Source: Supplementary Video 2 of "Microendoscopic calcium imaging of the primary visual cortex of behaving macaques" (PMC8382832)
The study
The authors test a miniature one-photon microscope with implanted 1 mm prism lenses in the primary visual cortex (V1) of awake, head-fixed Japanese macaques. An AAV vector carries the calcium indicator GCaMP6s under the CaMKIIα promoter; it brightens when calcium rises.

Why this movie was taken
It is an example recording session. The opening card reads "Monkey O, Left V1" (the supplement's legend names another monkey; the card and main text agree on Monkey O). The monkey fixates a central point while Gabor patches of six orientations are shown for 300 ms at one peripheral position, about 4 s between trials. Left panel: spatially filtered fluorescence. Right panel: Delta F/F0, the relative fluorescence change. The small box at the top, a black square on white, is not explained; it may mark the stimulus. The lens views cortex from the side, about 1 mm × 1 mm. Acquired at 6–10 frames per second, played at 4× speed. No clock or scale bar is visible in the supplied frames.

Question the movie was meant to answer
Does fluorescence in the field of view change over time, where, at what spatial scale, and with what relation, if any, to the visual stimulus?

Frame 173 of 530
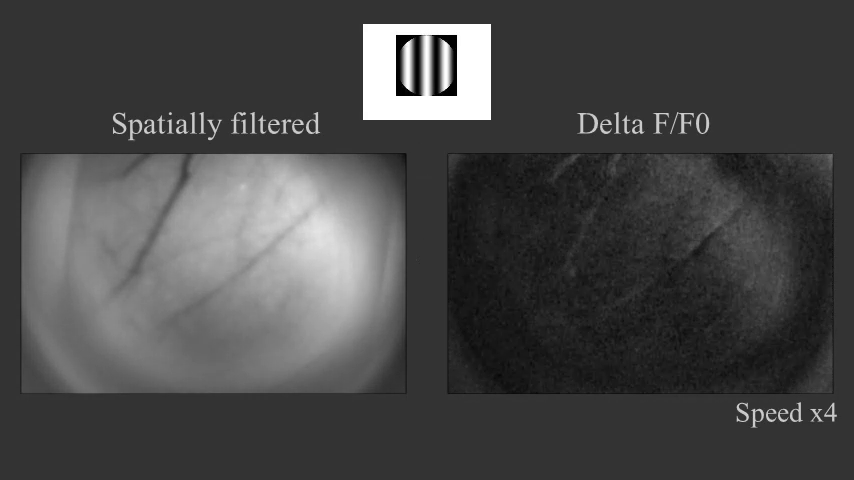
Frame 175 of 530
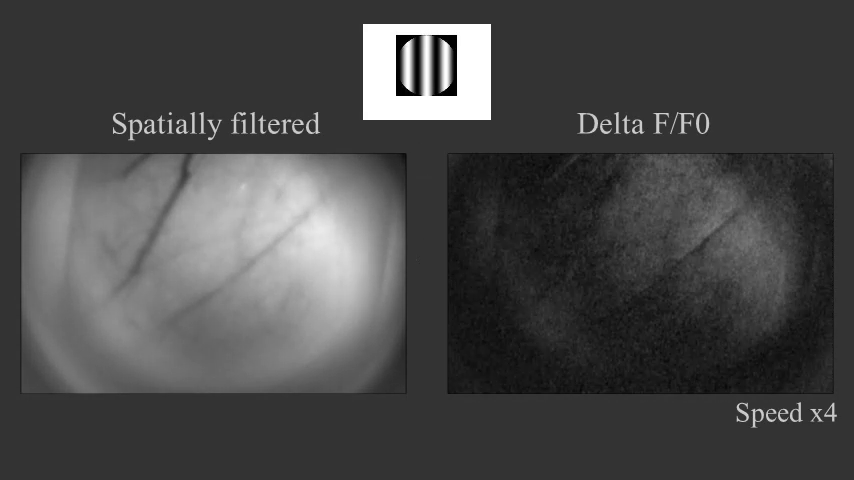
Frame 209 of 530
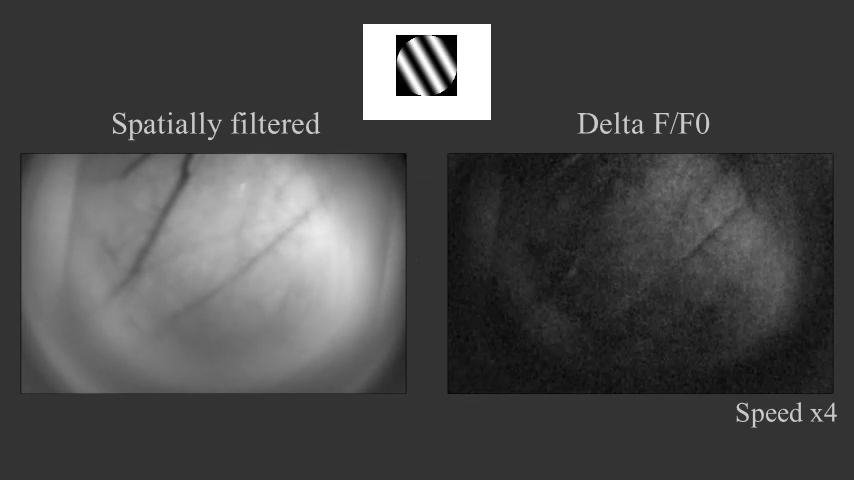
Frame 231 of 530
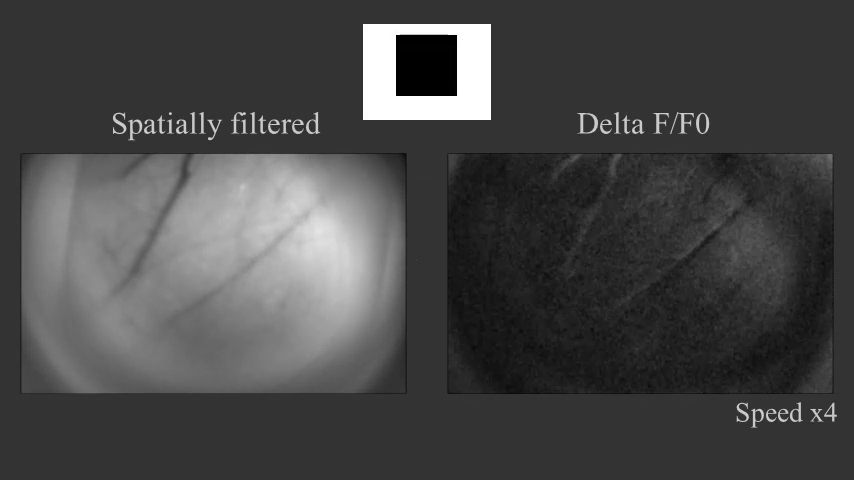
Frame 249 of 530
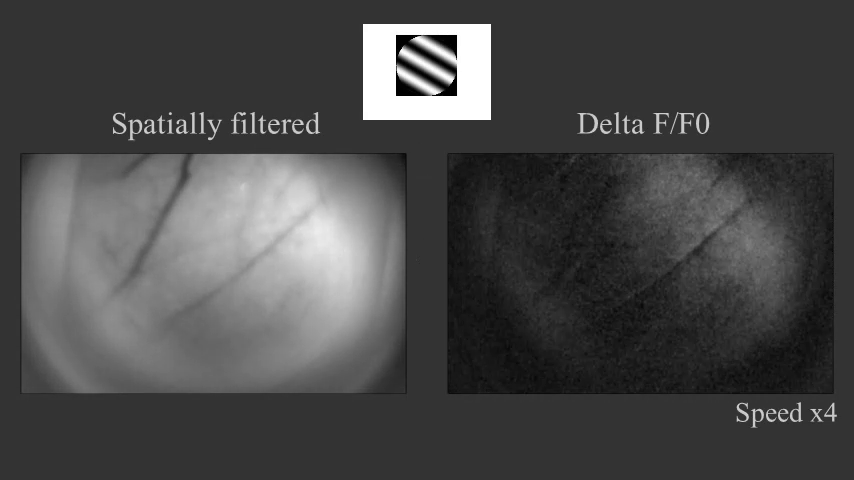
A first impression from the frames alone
Late, grating-free rises cluster 10–22 frames after grating onset, suggesting a hidden trial event rather than random firing. The notes treat each second rise separately. Against grating onsets read from the kymograph (near frames 136, 205, 276, 309, 443 and 477), they fall at about +13 (149), +18 (223), +17 (293), +17 to +22 (326–331), +13 (456) and +10 (487). All lie in the first two thirds of the blank period. GCaMP6s clearance alone cannot raise the signal again. A loose lock to the trial would fit a saccade at fixation end, reward, offset of the fixation point, or delayed feedback to V1. Fully spontaneous firing should scatter across the blank. Only six events exist, the one near 223 coincides with a vessel jump, and a weak lift near 435 (about +31) is a possible exception.

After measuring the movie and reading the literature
Second V1 rises are real; trial lock unproven
In one clip from a monkey's primary visual cortex, the calcium signal rose a second time after 5 or 6 of 14 gratings, about 2 to 3 seconds later and with no grating shown, but the clip cannot show whether a task event triggers these rises or whether they are bursts of ongoing activity.

The deciding test cannot be run: no eye, lick, reward or fixation-point timing comes with the clip, and there are no blank trials. What follows concerns what is seen, in one movie with 14 gratings.

After every grating V1 brightens and then fades. On some trials it brightens again with no grating shown. All six second rises named by the first reader are present between the vessels, in both panels, at 11-22% of the signal range. Five of six lie mainly over tissue the grating excites, with image shifts of a tenth of a pixel or less. The one at 223 is diffuse, shows a vessel edge and should be set aside. Measured beyond the thin vessel, an area not used to choose the events, two (149, 329) are unmistakable, while 293 and 488 are weak there; a control corner does not rise.

The timing claim is less secure. A fixed rule adds a clear rise at 471, 29 frames after onset, which the reader missed. With it, 6 of 7 events fall at 10-22 frames, a window covering about half the blank. Against evenly spread lags that is p=0.065, and 0.30 at a looser threshold; only the hand-picked six reach 0.016. A stricter null, shifting activity within each trial and detecting again, gives p from 0.018 to 0.41 for counts and 0.004 to 0.13 for fractions. This suggests a bias without securing it. Nor does it name a hidden event, since activity outlasting the grating would give the same bias. Lags are as scattered from the previous grating as to the next.

The cluster repeats convincingly in neither other movie. Monkey U has second rises mostly at 20-25 frames, 2 of 5 in the window; Monkey O's right hemisphere has only two.

The best independent hint for the reader is in the paper. Fig 4c averages trials from this hemisphere, in another kind of session, and roughly 7 of 15 panels show a small bump at about 2-3 s, some for positions that barely drive the cell. The text ignores it, error bands are wide and I read it by eye. Fig 5d shows irregular activity between onsets.

My judgement: genuine intermittent activity in responsive tissue, more likely ongoing than triggered, with a trial event at about 30%. The nearest known work, task-entrained V1 responses without visual input, is in blood flow and is not predicted by spikes. Aligning the 120-trial sessions to fixation end, saccades and reward would settle it.

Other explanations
1) Trial-timed event: post-fixation saccades, licking or reward, fixation-point offset (about 30%). For: 6/7 between-vessel events in the window; a check support; Fig 4c bumps at about 2.1-3.1 s in roughly 7 of 15 panels, read by eye, several outside the receptive field. Against: 0 of 2 movies repeat the cluster convincingly; many trials lack a rise; the other 8 panels show no clear bump; the previous onset aligns no better than the next. Rises start 1-2.7 s after onset, late for the water drop itself. Fixation onset precedes each grating by at least 3 frames without a rise in the average, which weakens a generic saccade account. Needed test: align to eye and reward records; not possible here.

2) Delayed feedback or offset response to the grating (about 10%). For: same tissue; slower decay at +5..14 than +14..24 in 2 of 3 movies. Against: variable lag, missing on many trials. Fig 7a decoding lasting to 3 s may be indicator decay.

3) Motion, focus or blood absorption (about 8% for the set; likely for 223). For: vessel-edge pattern at 223; across blank frames brightening correlates with x shift at -0.35. Against: shifts of 0.1 px or less; lower-left control does not rise.

4) Display scaling, repeated frames, saturation: rejected.

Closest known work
Nearest opened: PMC6493772 (passages). Monkey V1 in a periodic rewarded fixation task, mostly in near darkness, shows task-entrained responses without visual input. Same: V1, fixation task, reward, no stimulus. Differs: blood volume over 10-20 s trials, not predicted by local spikes, with only a weak, unreliable periodic spiking fluctuation. Left as new, if trial lock were shown: a faster GCaMP6s rise in grating-responsive tissue.
PMC9049970 (passages): human fMRI counterpart; restates that such responses are poorly predicted by spikes or LFP.
PMC4956408 (passages): widefield GCaMP6f in macaque V1; blank-trial average subtracted, which would remove a trial-locked signal. No late rise in the passages returned.
PMC7673548 and PMC6340263: search openings only, not opened; human task-related responses, and saccade-related LFP in V1.

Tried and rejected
Saturation and repeated frames: none. Motion as a general cause: shifts too small; kept for 223. Alignment to the next onset: equal spread, undecided. Deconvolution for extra late drive: depends on decay and area. Burst size in early against late blank: no difference. Detection-aware null: mixed in the main movie, negative in Movie 1, too few events in Movie 3. Independent-area test: clear for 2 of 6, weak for 293 and 488. Orientation: no obvious preference, too few trials. Literature searches for V1 calcium or spiking tied to reward or saccades in the dark: no matching report.

